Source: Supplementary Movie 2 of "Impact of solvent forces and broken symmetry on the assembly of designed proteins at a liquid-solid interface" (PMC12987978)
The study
The authors use in situ high-speed atomic force microscopy (AFM), machine-learning image analysis and Monte Carlo simulations to follow a de novo designed protein nanorod, DHR10-mica18 (about 3.6 × 20 nm), on two kinds of mica, muscovite and fluorophlogopite. The rod carries glutamates spaced to match the potassium sublattice, which is identical on both micas.

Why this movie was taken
It is one of a pair, one per mica, in 3 M KCl. There are no cells and no fluorescence. (A) AFM data, false colour, brighter normally meaning higher; (B) machine-learning semantic segmentation of rods; (C) recognised rod centres, green dots; (D) small inset, Fourier transform (FFT) of the rod centres. Scan size 200 nm. The printed clock runs from 00:00:00:0 to 00:09:39:0, read here as about 9 min 39 s. Unsure: the printed text says muscovite, but the supplement's description and file order say fluorophlogopite; the label is probably a mistake.

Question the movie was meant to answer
How do the rods attach, move and orient on this surface over time, and how much order, if any, do they reach?

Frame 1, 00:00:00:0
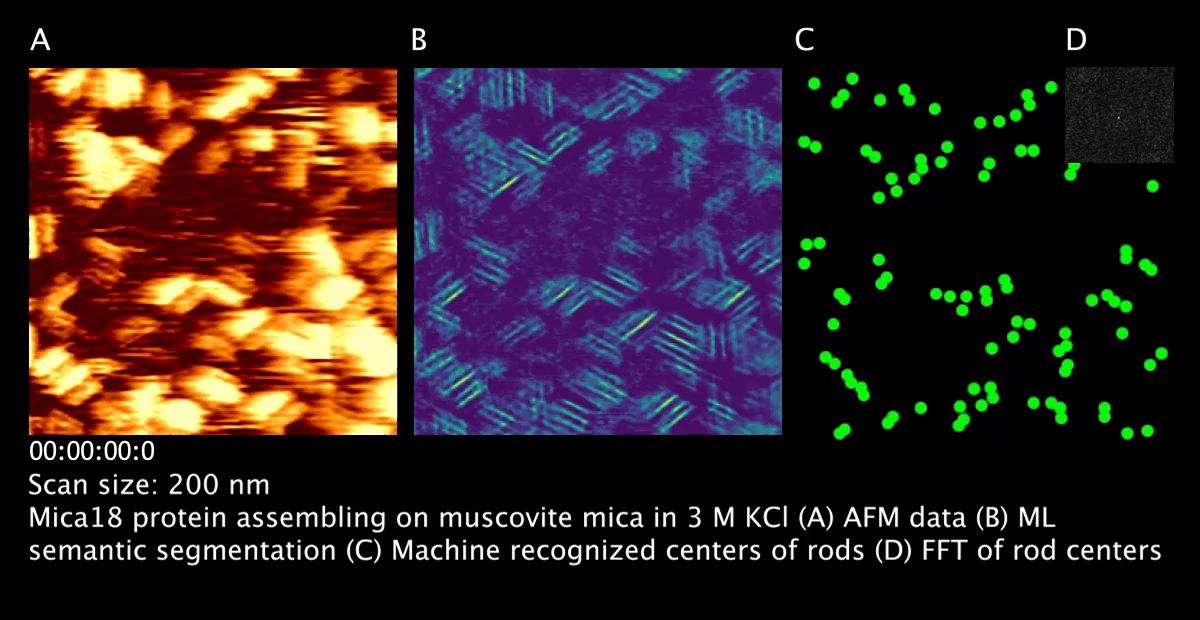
DHR10-mica18 is a rigid designed helical-repeat protein whose glutamates are spaced to match the potassium sublattice of mica. In 3 M KCl, potassium ions probably bridge these carboxylates to the negatively charged surface, while the concentrated salt screens repulsion between rods. Each rod can then adsorb, detach, shift or rotate between lattice-favoured directions, and pack side by side with neighbours. Because both micas present the same potassium sublattice, the paired movies test whether that match alone dictates order; the printed label says muscovite, but this is probably fluorophlogopite.

At clock zero adsorption is already under way, and the surface holds a partly filled, disordered layer. Rods lie flat in small bundles of a few parallel neighbours, and the bundles point along roughly three directions about 60° apart, as expected if a pseudo-hexagonal lattice sets orientation without favouring one direction. Their recognised centres form short, broken rows across the bundles, and the FFT shows no clear lattice peaks, so order is local only. Between bundles, an apparently sparse band is streaked along the scan lines, perhaps by rods moving faster than the tip can image them, though tip noise could look similar. The dots therefore count only rods held long enough to be resolved.

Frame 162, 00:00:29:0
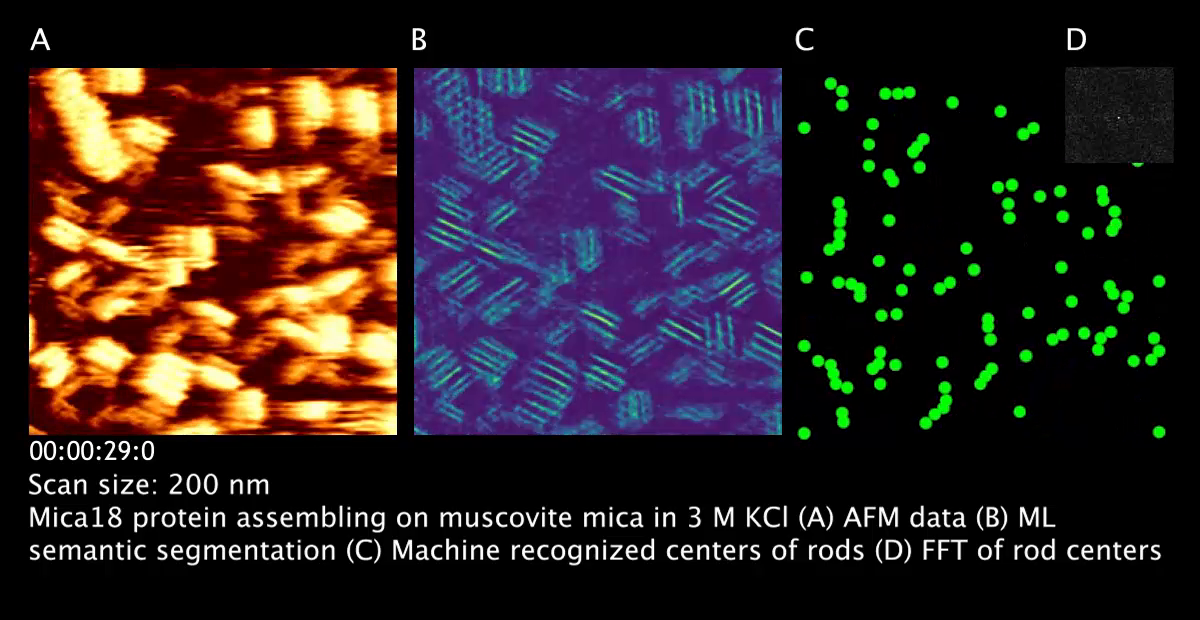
The rods keep exchanging rapidly while a few larger bundles last, so the layer is reshuffling more than ordering. In the sparse middle region, small bundles appear, vanish or are replaced in another direction within seconds. More occupy it at 29 s, though that may be only a fluctuation. AFM cannot tell whether a lost rod desorbed, slid or rotated away.

By contrast, the patchy cluster at upper left consolidates within about 10 s into a strip roughly one rod length wide and several rod widths long, which then persists. That shape suggests rods stacked side by side. Contact with several neighbours probably slows their escape, while rods in small bundles are held less firmly.

All three directions remain populated and the FFT stays featureless, so local stacking has not spread into a shared lattice. One correction: the dots also undercount this stable strip, where segmentation gives a cross-hatched pattern, so missing dots do not always mean mobile rods.

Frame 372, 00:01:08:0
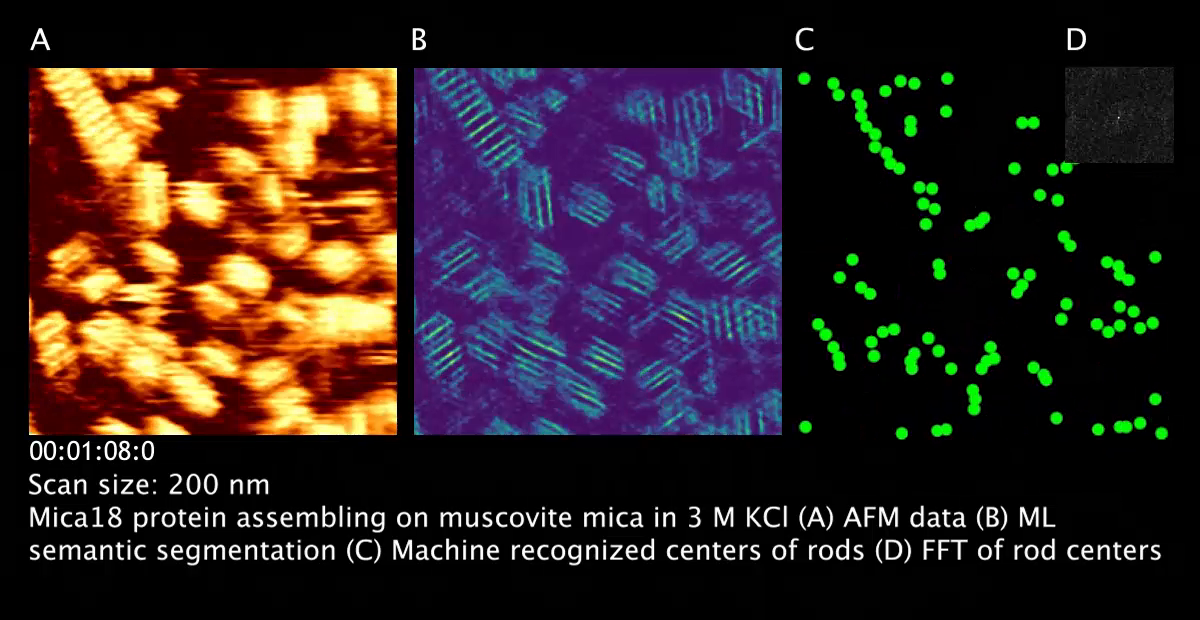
The side-by-side stacks are now outlasting the rest of the layer, but in competing directions. Around 48 s the individual rods in the long-lived strip become resolvable, and by 1:08 they form a ladder of parallel rods lying across its length, with centres in one nearly straight file. This supports the stacking proposed earlier; the earlier cross-hatching was probably a failure to separate rods. Whether the rods settled into register or the tip simply resolved them better is unclear.

Toward the lower right, a stack of near-vertical rods also persists and widens to several rods. A bundle with a similar steep orientation appears near the strip's end within the last few seconds, where it could obstruct extension of the strip. Meanwhile the small bundle beside the strip dwindles, and the central bundles still turn over within seconds. Neighbour contacts therefore probably stabilise rods within each stack, while lattice-equivalent directions let stacks conflict. The FFT still shows no clear peaks, so order remains local.

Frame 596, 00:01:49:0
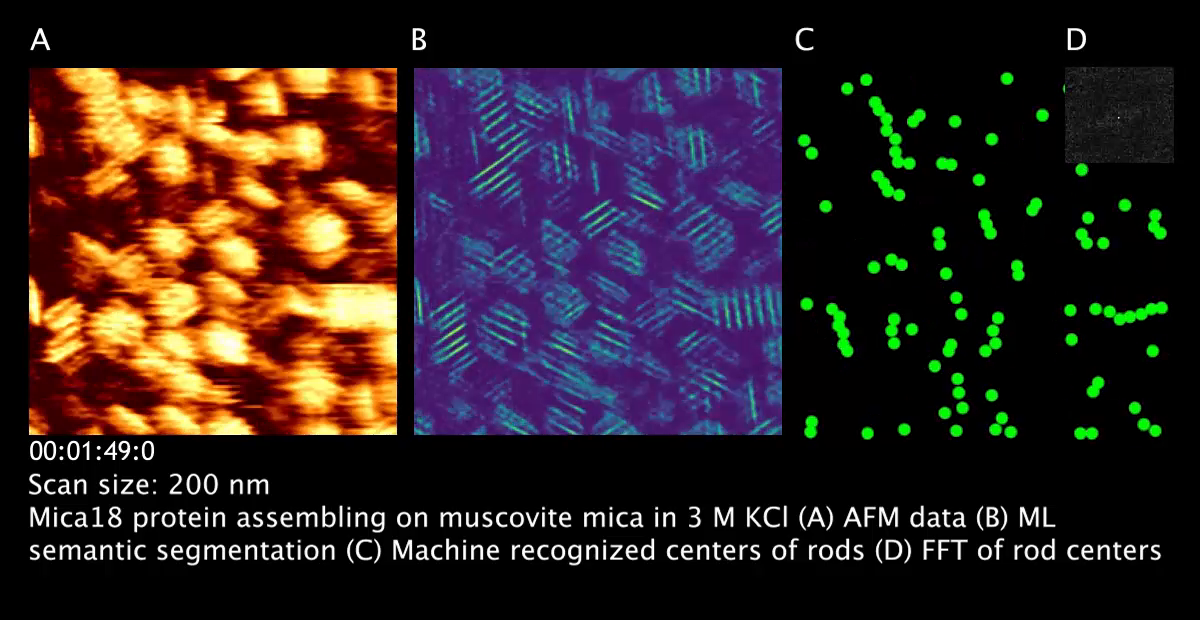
Stacks still outlive single bundles, but they grow and fray at their edges rather than spreading order across the surface. The upper-left strip keeps its ladder of parallel rods; its outer end is leaving the view because the scanned area drifts slowly, which does not mean that rods leave. At its inner end a small bundle with the same rod direction has attached from about 1:22, its centres forming a second short file offset from the first. New rods probably share the lattice direction without being forced into line. The steep bundle beside that end also holds: three or four near-vertical rods remain at 1:43–1:49, although the bundle shifts a little between scans, so it may still block the strip from lengthening there.

The near-vertical stack at the right edge persists and now shows about seven centres in one file. Elsewhere, compact islands re-form in different directions, and some look rounded and cross-hatched. The largest, toward the right, nevertheless keeps one tilted rod direction throughout, so a rounded look does not by itself mean that rods are turning. All three directions survive, and the FFT remains without clear peaks.

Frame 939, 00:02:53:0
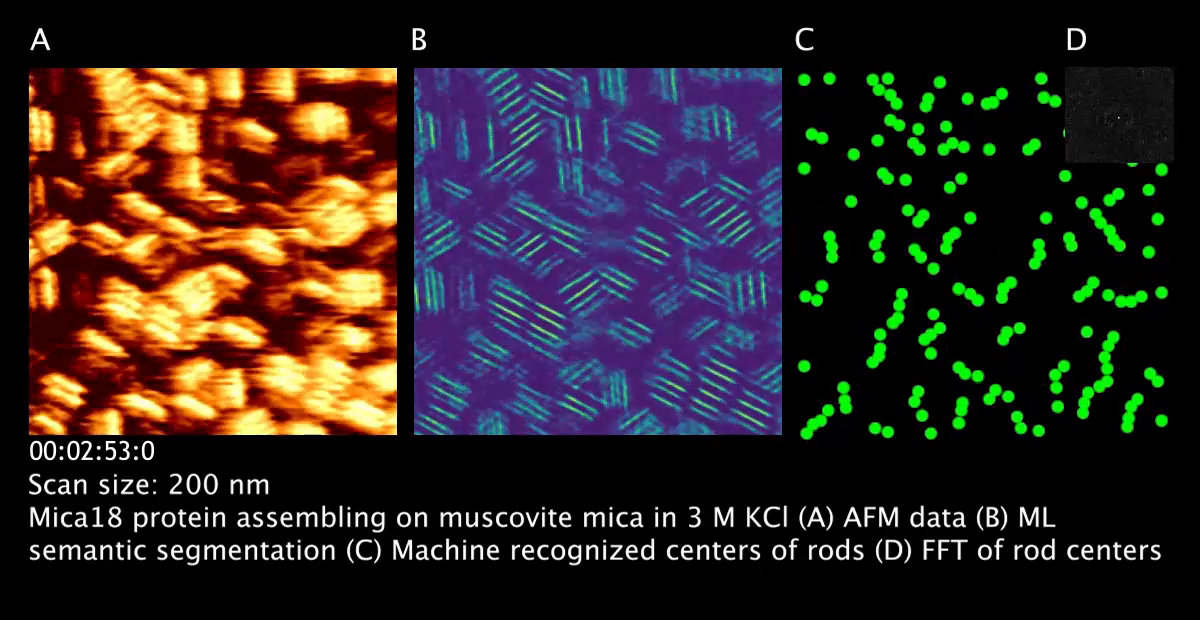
The rods are coming to favour one of the three directions, although they settle into more small stacks rather than one lattice. The tilt that dominates the lower half rises from about 0.44 of the readable rod signal at 1:50 to about half by 2:10 and holds there, reaching roughly 0.7 in the lower half, while the other tilted direction declines. The recognised centres fluctuate yet end clearly more numerous than at 1:49, but the area covered by protein hardly changes. Probably rods are held longer and resolved better, with little net adsorption.

The large rounded island toward the right keeps the minority tilt throughout and reads as a clear ladder by 2:53, so its earlier blur was probably poor resolution rather than rods switching direction. The upper-left strip persists, and from about 2:22 a second near-vertical bundle lies end to end with the one beside its inner end, so a competing direction is entrenched there. Toward the lower right, neighbouring stacks share one direction in parallel files, while the near-vertical right-edge stack has shortened. The FFT shows at most a faint ring, suggesting a common spacing without common alignment.

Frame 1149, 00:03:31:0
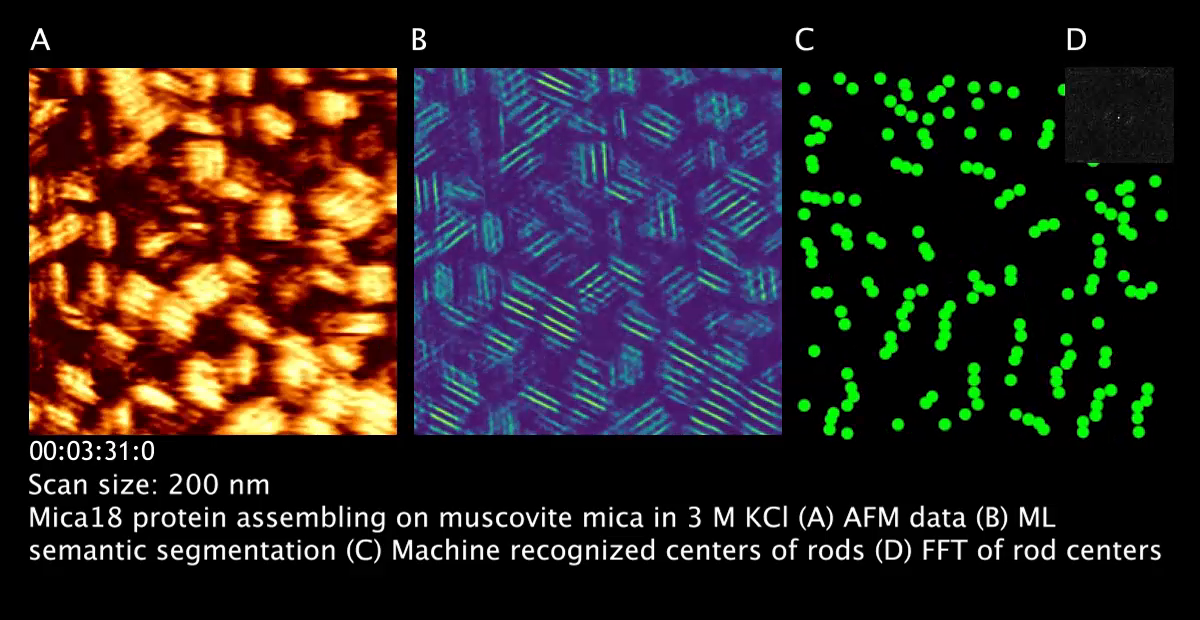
The layer now turns over without clear net gain: many stacks hold, while smaller bundles dissolve, change direction and even move as a unit. Near the centre, a tilted bundle turns cross-hatched at 3:04–3:05 and reads as a stack of near-vertical rods by 3:10. Between 3:26 and 3:31 that stack then shifts about 17 nm along its own rods' axis, nearly one rod length, passing through intermediate positions while its neighbours stay put. This looks like rods sliding together on the surface, as if held side by side more firmly than to the mica, although rapid rod-by-rod exchange could look similar.

Left of centre, two stacks meeting at about 60° hold their places throughout. Probably each sits in its own lattice direction, so merging would require many rods to let go and turn together. Toward the lower right, parallel files read as one aligned patch reaching the edge. The near-vertical pair beside the upper-left strip breaks up, re-forms and ends as one bundle. On the left, new near-vertical bundles replace tilted ones by 3:26. Recognised centres dip and recover to about the 2:53 level, and the FFT still shows no lattice peaks.

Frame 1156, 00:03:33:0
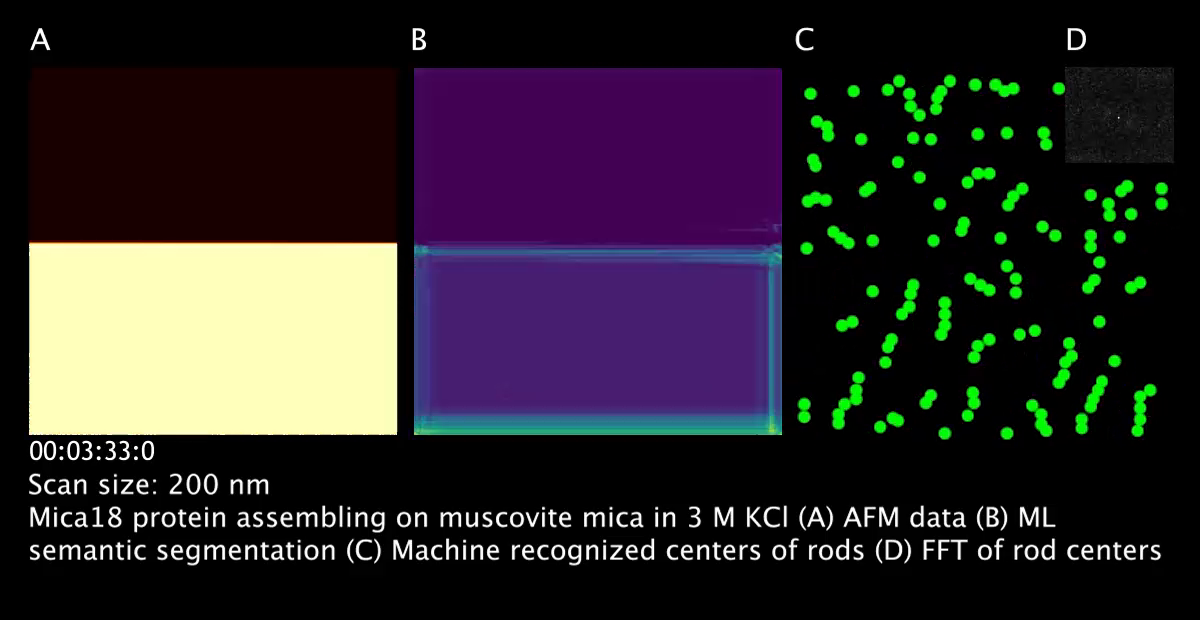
The rod layer cannot be read at this moment: the height map becomes two flat, featureless halves, which is a break in the AFM record, not rods desorbing or a solid layer forming. A surface that held dozens of stacks two seconds earlier would not empty and fill along one straight scan line. The segmentation outlines only the edges of those blank areas, so it carries no information about rods either.

The recognised centres still show a rod pattern, which this blank image could not have produced, so they were probably carried over from a neighbouring readable scan. If so, they indicate that the files left of centre and toward the lower right lasted up to about the break, while scattered centres elsewhere shifted, matching the earlier contrast between stable stacks and mobile small bundles. The FFT still shows no lattice peaks. Differences seen after this gap could reflect a shifted scan area or missing time as well as rod motion.

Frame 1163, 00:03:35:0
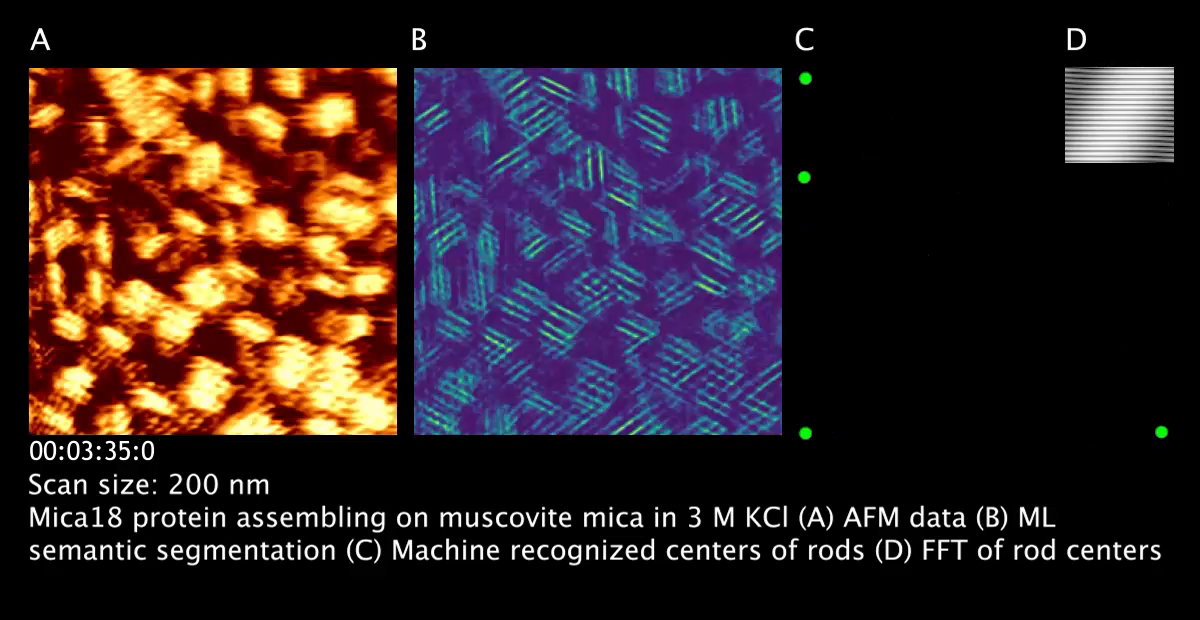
The rod layer came through the break essentially intact: once the AFM regains the surface, it again shows dozens of small stacks in about three directions, separated by lower gaps. Left of centre, two stacks still meet at an angle near the places marked by their last recognised files. The broad upper-left patch also remains, so the scan area probably did not shift far and neighbour-stabilised stacks outlasted the gap.

Elsewhere, including the lower right, many islands look rounded or cross-hatched. Their rods may be switching direction, but a tip that has not fully settled could blur them equally, so this is not yet evidence of lost alignment.

The four edge centres and the striped FFT do not indicate desorption or sudden lattice order. They fit detections on the blank image's borders, and so few points produce fringes. This supports the carry-over suspected earlier: centres and FFT lag the height map by roughly one scan here, and possibly throughout.

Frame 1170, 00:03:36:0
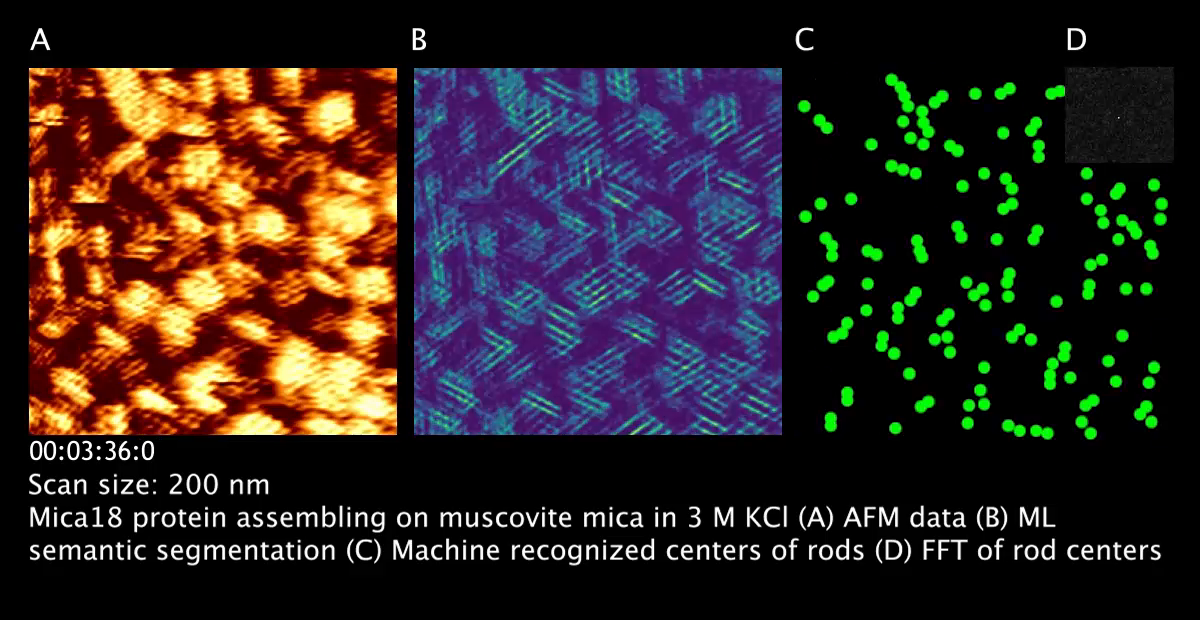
The rod layer shows no reliable change in this second: stacks and the gaps between them stay put. Fine hatching now overlies the whole field, the low areas between stacks included, so it is probably mostly imaging noise and rods inside single islands cannot be said to turn or leave. Near the lower-left edge, an island still shows parallel rods in the tilted direction it had before the break. Left of centre, the stacks that met at an angle still meet there. Where individual rods can be made out, the break therefore seems to have left the arrangement as it was.

The return of well over a hundred recognised centres is not a burst of adsorption, because the height map was already populated at 3:35. The file in the broad upper-left patch fits the ladder segmented there one scan earlier better than its present blur, supporting the suspected lag. Centres form short files pointing different ways, and the FFT has only its central spot, which carries no order. The rods thus remain locally stacked without a shared lattice, as before the break.

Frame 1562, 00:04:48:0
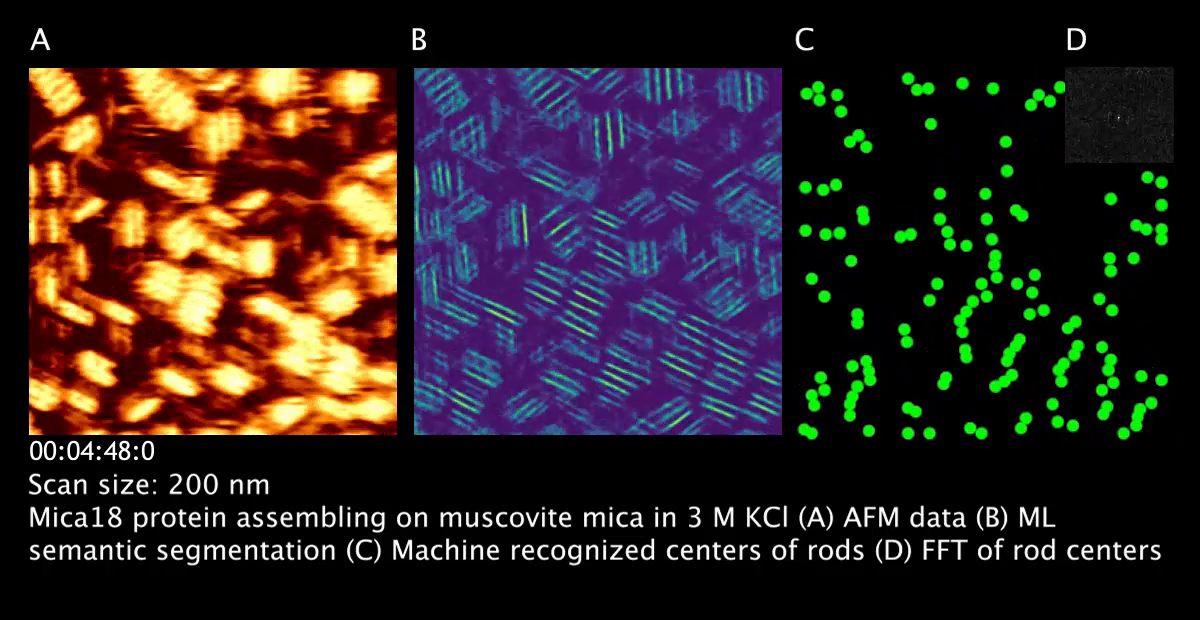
The rods are now building patches wider than a single stack, in one dominant direction, probably by realigning and exchanging more than by net adsorption, since recognised centres do not clearly increase. In the lower half about four-fifths of the readable rod signal lies in this shared tilt, against under a third in the upper half. Toward the lower right, several parallel files are in place by about 4:05 and remain aligned at 4:48. Just below centre, two adjoining islands become legible as a two-file patch of parallel rods over tens of seconds. Neighbours already sharing a direction probably trap incoming rods in it and make turning away harder.

The upper half stays mixed: near-vertical stacks persist there beside tilted ones. Right of centre a gap opens by about 4:24 and stays low for roughly ten seconds; by 4:36–4:40 rods of the minority tilt fill its lower part beside near-vertical ones, so weakly held rods still turn over and local vacancies can be taken by any direction. The FFT shows at most faint features near its centre, a hint of repeated spacing rather than a shared lattice.

